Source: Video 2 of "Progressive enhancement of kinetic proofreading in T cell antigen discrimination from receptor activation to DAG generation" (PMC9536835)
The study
The authors use a light-controlled receptor to ask where in the T cell antigen signalling cascade cells measure how long a ligand stays bound. Human Jurkat T cells express zdk-CAR, a chimeric receptor that binds the protein LOV2 in the dark; blue light interrupts this binding. Cells sit on a supported lipid bilayer carrying LOV2 as ligand and ICAM-1, which gives light-independent adhesion.

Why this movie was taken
It is part of testing live signalling reporters with the ICAM-1 adhesion method. Single greyscale panel of several cells, showing a fluorescent Zap70 reporter (by the methods, probably a Halo tag with JF549 dye, imaged by TIRF, which shows signal near the bilayer). Zap70 is a kinase that can bind phosphorylated ITAMs on the receptor. Cells had adhered for 5 min before the start. Strong blue light for 2 min alternates with 3 min dark; the top-left label gives the light status. Clock (MM:SS) runs 00:00 to 06:59, about 2 s per frame. Scale bar 20 µm.

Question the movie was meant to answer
Does the Zap70 signal at the cell footprint change with the blue light, and if so how and when?

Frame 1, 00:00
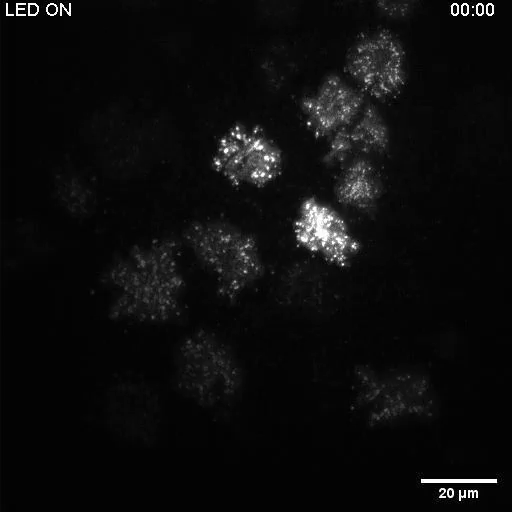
These Jurkat cells are pressed onto a bilayer that acts as an artificial antigen-presenting surface, and most footprints already hold Zap70 in discrete puncta. When zdk-CAR binds LOV2, Src-family kinases such as Lck phosphorylate the receptor's ITAMs. In T cells generally, Zap70's tandem SH2 domains then dock on doubly phosphorylated ITAMs, bringing the kinase from the cytosol to the membrane, where it can phosphorylate LAT and SLP-76. Signal near the bilayer therefore reports mainly docked Zap70, over a dimmer haze of cytosolic reporter close to the membrane.

Blue light breaks zdk-CAR from LOV2 while ICAM-1, probably through the integrin LFA-1, holds the cell down. The experiment can thus ask whether Zap70 leaves when ligand is lost, without the cell itself detaching.

The LED label is on, but docked Zap70 cannot vanish instantly, so the puncta probably are receptor clusters built during the preceding adhesion, presumably in the dark. Footprints are spread, roughly 10–20 µm across. One bright cell carries large puncta mostly toward its periphery, another is densely filled, and others show fine speckles or are barely visible. Much of this range probably reflects reporter expression, so each cell is best compared with itself over time.

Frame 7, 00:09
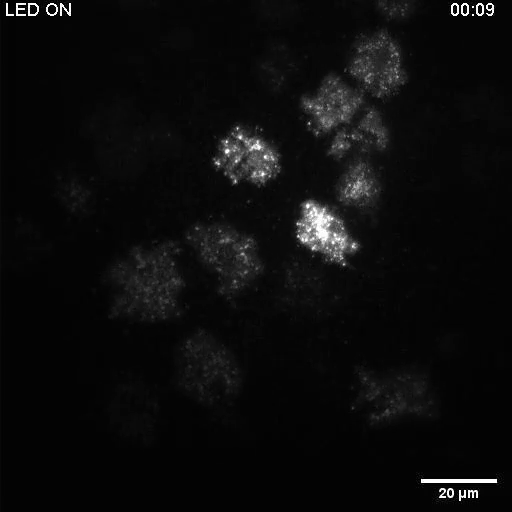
Zap70 is leaving its receptor clusters within seconds of blue light. Across most cells the puncta dim progressively over these 9 s while the diffuse signal persists; on average they have lost about 40% of their contrast, although fine speckles remain in the cells below the bright pair. The bright cell with large peripheral puncta keeps the strongest ones, but smaller and weaker; the densely filled cell also loses punctate contrast, though its centre stays bright.

Footprints barely change, so the cells remain attached, consistent with ICAM-1 holding them, and detachment does not explain the loss. Photobleaching alone should dim puncta and haze together, and so fits poorly.

Probably, once zdk-CAR lets go of LOV2, phosphatases such as CD45 regain access and strip the ITAMs, so Zap70 that unbinds cannot re-dock. Freed receptors could also diffuse apart still carrying Zap70; this reporter cannot separate the two. Surviving puncta may be denser clusters where rebinding slows the loss.

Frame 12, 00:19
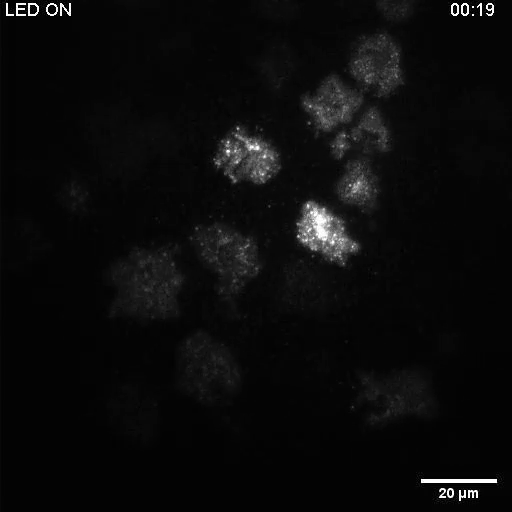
Zap70 keeps draining from its receptor clusters, gradually and without a sharp step. Puncta fade further in nearly every cell, to about a third of their starting contrast above the later floor, while the haze dims much less. The lower footprints approach an even glow, with a few fine speckles left, most clearly in the cell nearest the bright pair.

In the cell with large puncta, the brightest survivors dim roughly in place rather than travelling inward or breaking into visible pieces. That fits molecules leaving clusters one by one, through Zap70 unbinding, receptors dispersing, or both. Half of the contrast is gone after about 12 s; in the paper's companion movie of bound LOV2, under the same pulses but in other cells, nearly all of the ligand enrichment is gone by then. Light thus probably breaks the ligand bond faster than the cell erases the signal, since the ITAMs must still be dephosphorylated and Zap70 must unbind.

The densely filled cell keeps a bright, smoother centre, probably abundant cytosolic reporter close to the bilayer. Footprints stay spread, so adhesion still holds without sustained receptor binding.

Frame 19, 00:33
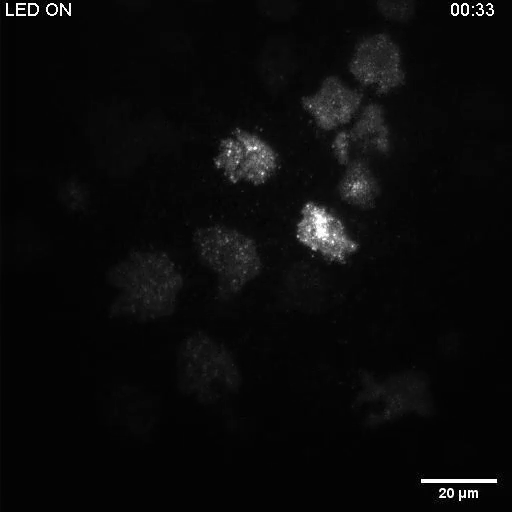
Zap70 is still leaving the receptor clusters, but the loss is now slow. In the cell with large puncta, many smaller spots sink toward the surrounding haze, while the bright group near its upper edge dims in place and persists. This slowing would fit a mixed population: easily lost Zap70 went first, and what remains may sit in denser clusters where rebinding delays escape.

The upper-right neighbours lose speckle contrast and look more uniform, as expected if their footprints increasingly report reporter that is not clustered. The cell just below the bright pair also fills in more evenly but keeps distinct fine speckles, so loss is incomplete. These could be residual phosphorylated receptors or reporter on vesicles near the membrane; one label cannot tell.

The densely filled cell's bright centre barely changes. A few margins smooth or draw in slightly, but every footprint stays down, so modest reshaping cannot explain the loss of puncta inside.

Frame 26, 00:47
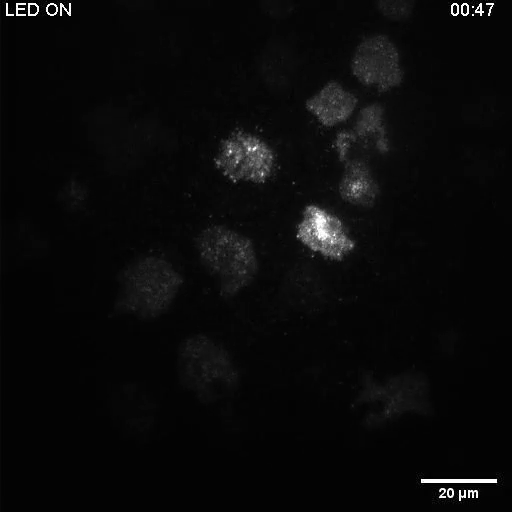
Zap70 loss has slowed to a trickle, and the clearer change is now in the cells themselves, which are drawing in their edges. The angular cell in the upper-right group becomes more compact, its two-lobed neighbour narrows, and the dim cell at far left pulls in its outer margin. This happens gradually, and every footprint stays attached. Probably, fading receptor signalling no longer sustains the actin-driven spreading it supports in T cells, while ICAM-1 adhesion keeps hold; ordinary edge movement is also possible.

The cell with large puncta also pulls in slightly, leaving small spots just beyond its margin. These could be tips of retraction fibres or membrane left on the bilayer, but their identity is unproven. Its bright upper group dims a little more yet persists, supporting a slowly lost fraction. Because footprints now shrink, total signal per cell would mix Zap70 loss with lost contact area; the fading of puncta inside stable regions remains the better evidence for release.

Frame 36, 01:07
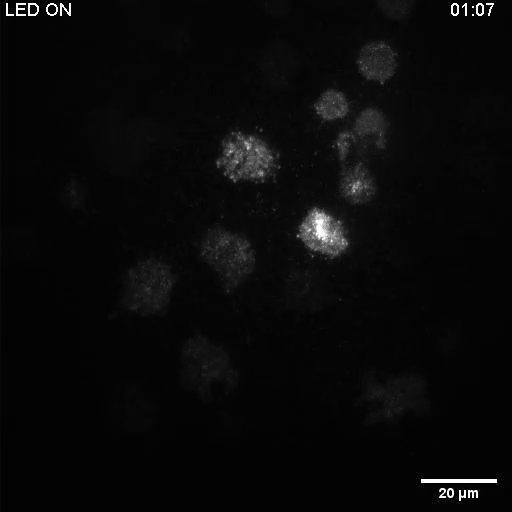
Several cells are now giving up their spread shape and rounding, while the last strong Zap70 clusters fade. The angular upper-right cell loses its corners over about 10 s, then settles into a disc about 9 µm across, down from about 13 µm. The cell above it also shrinks and rounds, the dim lower-left cell draws in, and the densely filled cell loses its pointed end. Smooth rounding from all sides suggests that cortical tension is winning as receptor-driven actin assembly falls, probably because less Zap70 activity reaches LAT, SLP-76 and the Rac pathway. This movie does not show actin, and blue-light effects on the cell are not excluded.

In the cell with large puncta, the persistent upper group dims clearly against its surroundings, so even that slow fraction is being lost. This cell keeps its footprint, so the retraction I noted at 00:47 did not continue there. Its fading clusters again separate Zap70 loss from lost contact.

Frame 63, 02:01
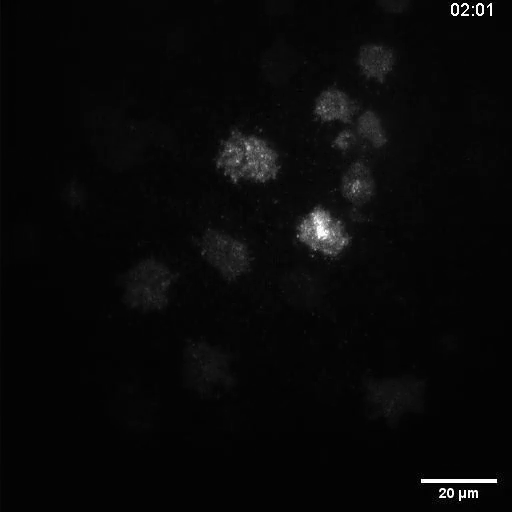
Zap70 at the membrane has settled near a floor, with loss before 01:07 far outpacing loss since. In the cell that held large puncta, a few small spots persist over a mottled haze and change little in nearly a minute. With ligand binding blocked, this probably reflects cytosolic reporter plus a little docked Zap70 kept by ligand-independent ITAM phosphorylation, or reporter on vesicles. The densely filled cell's steady bright centre fits a pool that does not depend on ligand.

Cell edges still move. The compact disc in the upper-right group pushes out a protrusion on one side from about 01:33, still in the light. This weakens my 01:07 link between signal loss and rounding: edges can advance without renewed clusters, perhaps through LFA-1–ICAM-1 contact. The narrow lobe beside it withdraws its tail into a small patch.

The LED label has just disappeared, and no Zap70 recovery is visible yet, so this frame is close to the light-on baseline for judging re-recruitment.

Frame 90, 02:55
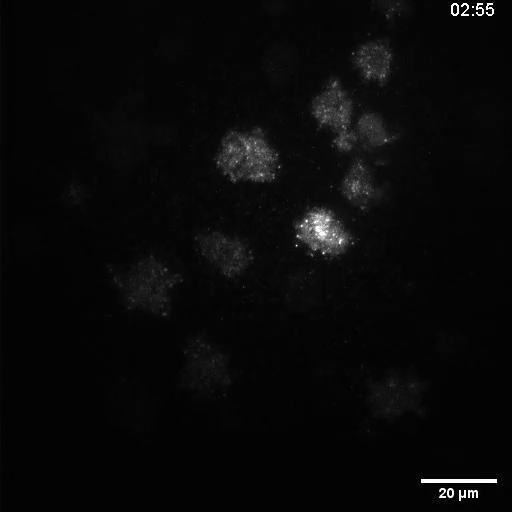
Zap70 is returning to discrete clusters in the dark, but much more slowly than it left. For roughly the first 25 s the footprints stay near their light-on baseline. Small puncta then sharpen in the densely filled cell from about 02:29, 28 s after light-off, and become distinct by 02:45–02:55, across its footprint and at its rim. Fine spots also appear in the top-right cell from about 02:31 and along the lower-left cell's margin.

The lag probably includes LOV2's thermal return to its dark state, which has a time constant near 80 s for wild-type Avena LOV2 (PMC3903614), followed by zdk-CAR binding, ITAM phosphorylation and Zap70 docking. In earlier work with this receptor, ligand occupancy also rose about 30 s after light-off (PMC6488292). Recovery of signal against bleaching supports reversible recruitment.

Recovery is uneven: the cell that held large puncta remains mottled, without regaining them. The lower-left cell extends pointed edges carrying spots, and the compact upper-right cell's footprint lengthens. Rim puncta could mark new ligand contacts at advancing membrane, though the densely filled cell gains puncta without much spreading, so larger contact area alone cannot explain them.

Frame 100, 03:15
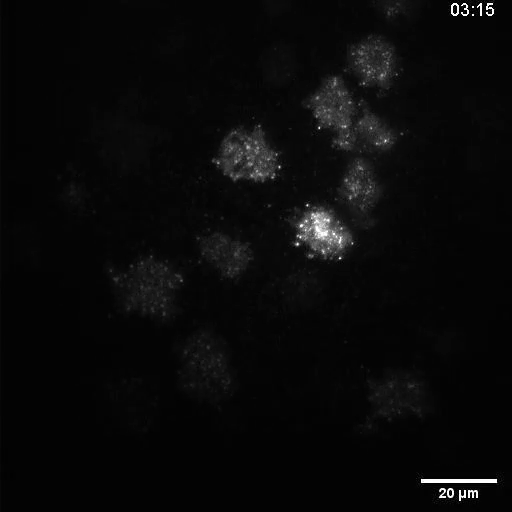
Zap70 re-recruitment has spread to most footprints, so the lag at 02:55 looks like a delay rather than a failure to respond. The cell that lost its large puncta now joins in weakly: its mottled haze starts to resolve into discrete puncta from about 03:05, across the interior and along the rim. These are smaller and more scattered than the originals, which suggests that receptors rebinding LOV2 form many new clusters, each then phosphorylated and able to dock Zap70. The cell just below the bright pair still shows no clear gain.

The densely filled cell keeps adding bright puncta, some at or just beyond its margin, and most of the dim lower cells gain fine spots. Several footprints widen as their puncta return: the top-right cell grows from about 11 to 13–14 µm, and the lower-left, bottom and lower-right cells each gain about 1.5–2.5 µm. Renewed receptor signalling probably supports this; in earlier work with this receptor, longer LOV2 binding gave more spreading (PMC6488292). The large-puncta cell gains clusters with little change in footprint, so recruitment does not simply follow growing contact.

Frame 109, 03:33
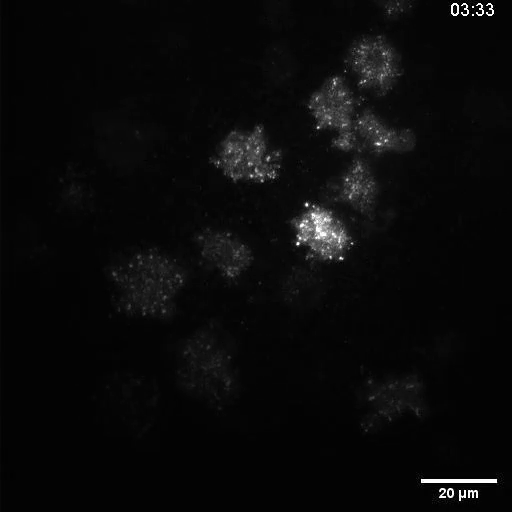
Zap70 is still being recruited, mainly by sharpening clusters across footprints that already responded. The lower-right cell shows this best: its spots and short streaks roughly double in contrast while its footprint stays about 15 µm across, so new docking, rather than new contact, probably explains that gain. In the lower-left cell puncta also strengthen over interior and rim, but the footprint widens by about 1.5 µm, so there docking and contact grow together. The top-right cell's puncta sit mostly around a dimmer centre.

The two-lobed cell of the upper-right group, now one larger footprint beside a small patch, pushes a rounded lobe outward by about 5 µm, mostly from about 03:21. The lobe is smooth and nearly free of puncta, while bright clusters sit at its base, so rim puncta need not mark the advancing edge itself. It could be a lamellipodium or a bleb.

In the cell that held large puncta, a new punctum appears from about 03:19 and stays fixed while a notch opens beside it by 03:33. Membrane has probably lifted or retracted there while the cluster remained held at the bilayer.

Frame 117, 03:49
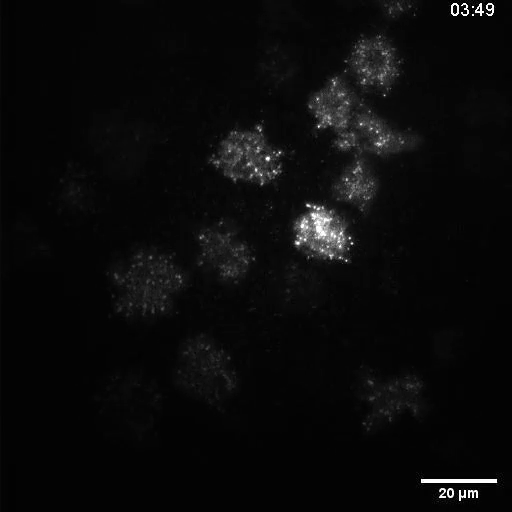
Zap70 recruitment is slowing in the cells that responded first, while late responders catch up. Contrast rises only slightly in the densely filled, top-right and lower-left cells, but it doubles in the cell that once held large puncta and in the dim cell just below the bright pair, which also extends a margin carrying fine spots. The cells' different lags thus spread one response over more than a minute.

The cell that once held large puncta closes most of its notch by about 03:43, so that retraction or lifting was brief. The punctum standing at the notch since about 03:19 did not move, and from about 03:39 it becomes one of the cell's strongest. Because it was there before the gap filled, returning membrane did not create it; more probably the cluster stayed engaged with LOV2 and kept docking Zap70.

The densely filled cell rounds out and lines its upper rim with a row of puncta. The two-lobed cell's lobe reaches furthest near 03:41, then thins and loses its rounded outline, still without bright clusters. Advancing membrane is thus not enough for strong recruitment. The lower-left cell barely changes.

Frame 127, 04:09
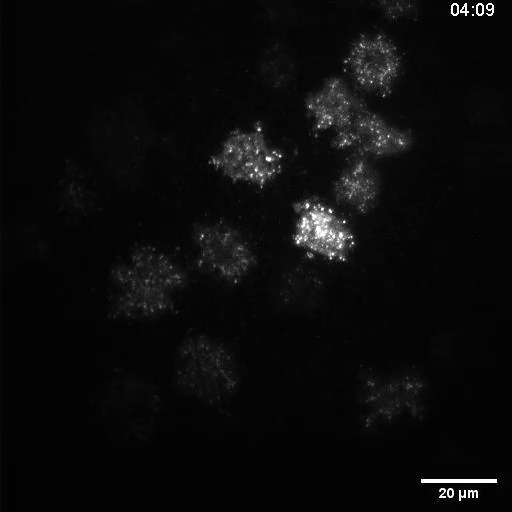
Zap70 recruitment is nearing a plateau in the dark: averaged over cells, puncta are at about 90% of the contrast they hold just before the next pulse. The lower-left cell changes little over these 20 s, but the densely filled cell, the top-right cell's ring, the cell that once held large puncta and the dim cell below it still gain. A slow approach is expected if LOV2 keeps reverting over a minute or more; near the plateau, new ITAM phosphorylation and Zap70 docking roughly balance dephosphorylation and unbinding, although slow bleaching could mask some rise.

The two-lobed cell's lobe now carries a cluster near its tip, visible from about 03:53 and strong by 04:03–04:09, while the lobe shortens and becomes pointed. Docking there lagged the membrane's advance and continued as it drew back, perhaps because receptors needed time to meet LOV2.

The densely filled cell pushes faint, rounded bulges beyond its upper and lower margins from about 03:59, probably small blebs. The cell that held large puncta draws in beside its upper spur, but the spur's clusters and its strongest punctum persist, so local edge movement does not release Zap70 generally.

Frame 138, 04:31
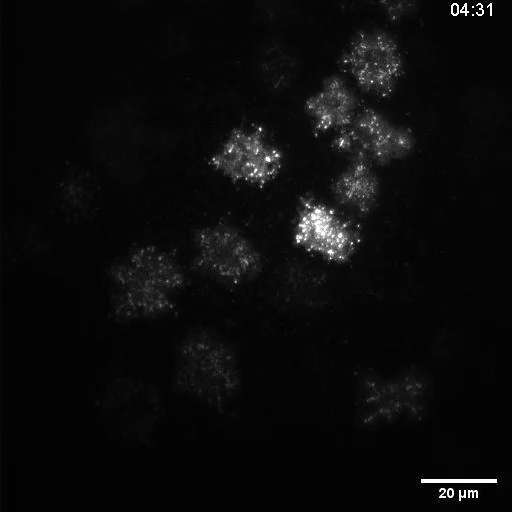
Zap70 recruitment creeps up towards its dark plateau: the top-right, lower-left and lower-right cells gain only slightly over these 22 s, the dim cell below the bright pair is still filling in, and the strongest punctum in the cell that once held large puncta stays bright and nearly in place. Such clusters outlast single frames by far, although individual Zap70 molecules may still be exchanging within them.

Membrane remodelling continues around this nearly stable signal. The two-lobed cell's pointed lobe broadens again from about 04:17–04:21, as a faint, smooth margin spreads past its tip cluster. That cluster hardly moves, so it is probably tied to receptors engaged on the bilayer rather than carried by the edge, and the new margin again lacks strong puncta.

The densely filled cell loses its small lower bulge by about 04:17 and later its upper one, and fine spots appear along its right margin. Such brief bulges fit blebs that retract. Its interior puncta stay dense, so these edge changes leave most docked Zap70 undisturbed.

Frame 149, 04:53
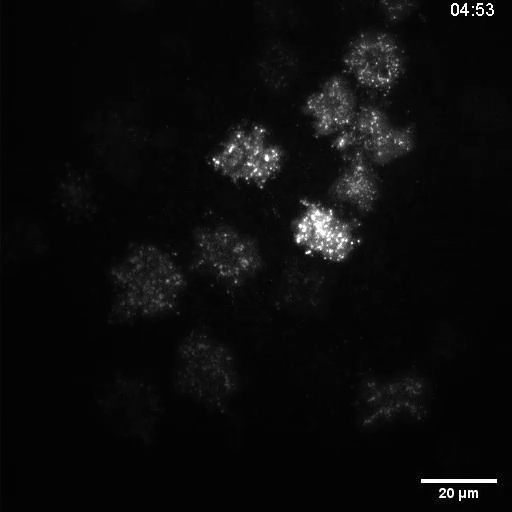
Zap70 is now at its dark plateau, with docking and loss roughly balanced. The densely filled cell and the cell that once held large puncta keep their strongest clusters nearly in place for 22 s, and the lower-left cell's contrast is unchanged. With the dark phase due to end near 05:00, this frame is close to the baseline for judging the next release.

Clusters still rearrange locally. In the top-right cell, a short arc of puncta comes to line one side of the dim centre from about 04:39–04:43, and the centre now stands out as a gap. Probably the membrane there lifts from the bilayer, limiting new receptor–LOV2 contacts, while Zap70 docks along the edge that still touches; inward transport of clusters is possible but not resolved.

In the neighbour just below, a bright group of puncta at one end weakens modestly while puncta elsewhere in the same footprint strengthen, so total clustered Zap70 does not fall. The two-lobed cell's tip cluster dips briefly, then returns to its earlier strength. Individual clusters can thus fluctuate in the dark, so the plateau describes the population rather than fixed sites.

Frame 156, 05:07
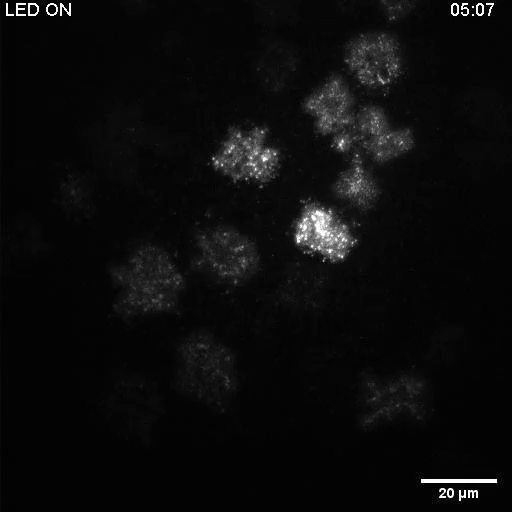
Zap70 is leaving its receptor clusters again, so a second pulse of blue light repeats the release and shows that clusters rebuilt in the dark still depend on ligand. Puncta hold steady through 04:57, the LED label is on by 05:01, and fading is clear by 05:05–05:07 in nearly every cell. By 05:07 the cells have lost about 40% of their punctate contrast on average. Steady bleaching would not accelerate with the light this way, and the footprints stay spread, so lost contact explains little of it.

Release thus begins within a few seconds, against about 30 s before recovery became visible in the fastest cells. LOV2 switches quickly in light but reverts slowly in the dark, which probably accounts for much of that asymmetry; the seconds of fading then reflect ITAM dephosphorylation, Zap70 unbinding and perhaps receptor dispersal.

The two-lobed upper-right cell and its angular neighbour fade fastest but still carry weak spots. The cell that once held large puncta and the densely filled cell keep weakened clusters in place, and part of the top-right cell's arc persists, so clusters again empty unevenly.

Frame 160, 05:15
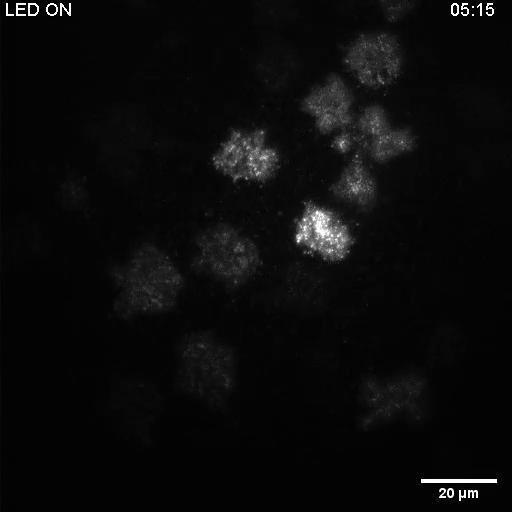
Zap70 continues to drain from its receptor clusters, about 15 s into the second light pulse, and the loss is graded rather than stepwise. In the cell that once held large puncta, the strongest punctum sinks from frame to frame until it is only slightly brighter than its neighbours. It neither travels nor visibly breaks apart, as in the first pulse, which again fits molecule-by-molecule unbinding, receptor dispersal, or both.

The top-right cell's arc lasts longest, still visible at 05:11–05:13 and much weaker by 05:15, while the neighbour below it becomes nearly smooth. The dim lower cells keep only faint speckle. Footprints hardly change, so Zap70 loss again precedes any marked retraction.

No cluster group here stands out as strongly as the upper group that survived the first pulse. Clusters rebuilt over 3 min are probably smaller and rebind less, though this remains a guess. The densely filled cell's puncta soften over its persistent bright centre, supporting a ligand-independent pool there.

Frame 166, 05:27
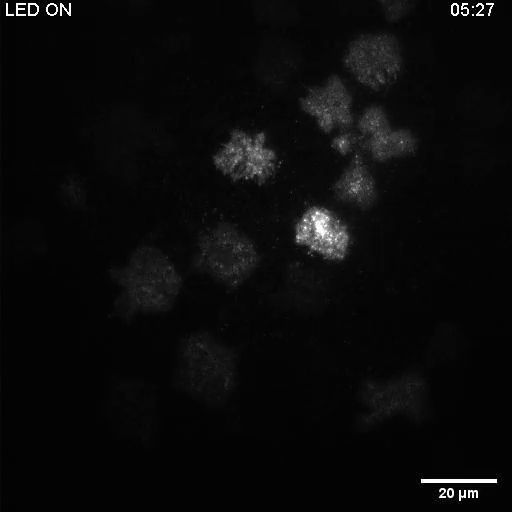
Zap70 release is nearing its floor about 27 s into the second light pulse, and cell edges are starting to draw in after most of the signal has gone. The two-lobed cell and its neighbour above are nearly even, and the dim lower cells keep only traces of speckle. In the cell that once held large puncta, the strongest punctum merges into a mottled haze.

The densely filled cell loses its pointed upper end and many rim spots, mostly by 05:21–05:25, leaving a smoother outline around its persistent bright centre. The formerly large-puncta cell pulls in along one side, leaving tiny spots just outside and finger-like edges, possibly retraction fibres or membrane remnants. Signal loss before retraction repeats the first pulse, consistent with weakened receptor support for spreading, though not proof of it.

The top-right cell's arc is largely gone, leaving short streaks at its lower edge, and its dim centre blends in. My 04:53 suggestion of lifted membrane is therefore weaker: the gap may mainly have been a region with little docked Zap70.

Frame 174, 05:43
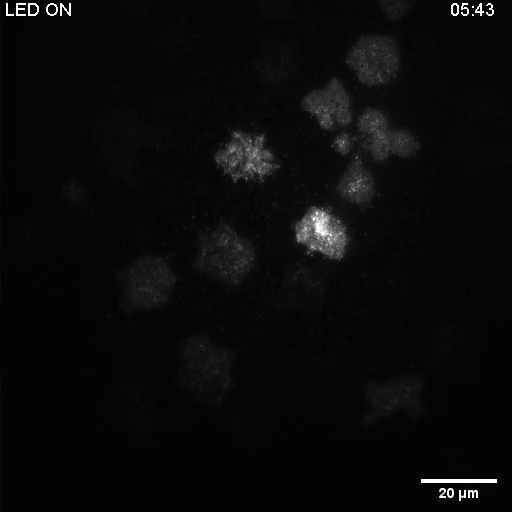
Zap70 at the membrane is now close to its light-on floor, and the cells are responding mainly by giving up spread edges. The lower-left cell withdraws its pointed margins gradually and rounds, narrowing from about 18 to 15 µm. The top-right cell loses the last short streaks at its lower rim and becomes a smooth disc, while the neighbour below it trades its jagged margin for blunt lobes. Shape change following signal loss in several cells, in a second pulse, strengthens the idea that receptor signalling supports spreading, probably through actin. A direct effect of blue light remains possible, and all the cells stay attached.

The cell that once held large puncta instead keeps a spiky outline, with short ridges and a finger-like extension on one side by 05:43. Its remaining texture may partly reflect folded or unevenly apposed membrane rather than docked Zap70. The densely filled cell's bright centre again persists, as expected for a ligand-independent pool.

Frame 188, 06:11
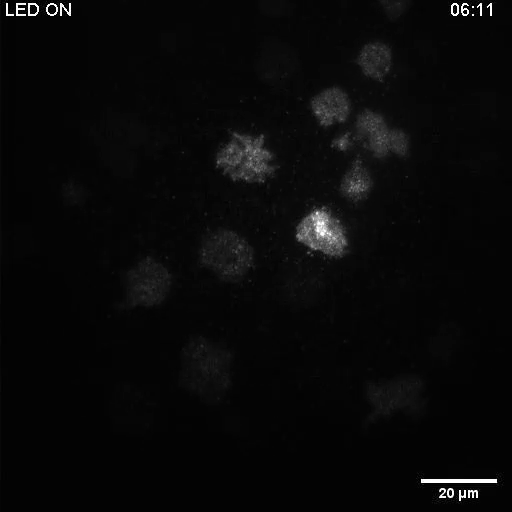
Zap70 stays near its light-on floor, while several cells now complete the shape change that follows its loss. The top-right cell shrinks from about 14 to 10 µm, most quickly after about 05:50, and its neighbour below draws in its blunt lobes to become a disc about 10 µm across. This comes roughly 1 min into the light, a delay much like that in the first pulse and well after the puncta faded. It therefore probably reflects slower relaxation of actin-driven spreading under cortical tension, although a direct effect of blue light remains possible.

The retracted footprints keep a similar haze, as expected if mostly cytosolic reporter remains. The lower-left cell narrows but trails a faint tail, suggesting adhesion still holds locally.

The response is uneven: the spiky cell keeps its ridges and most of its area, and the densely filled cell changes little around its bright centre. Loss of docked Zap70 thus does not force every cell to round on this timescale.

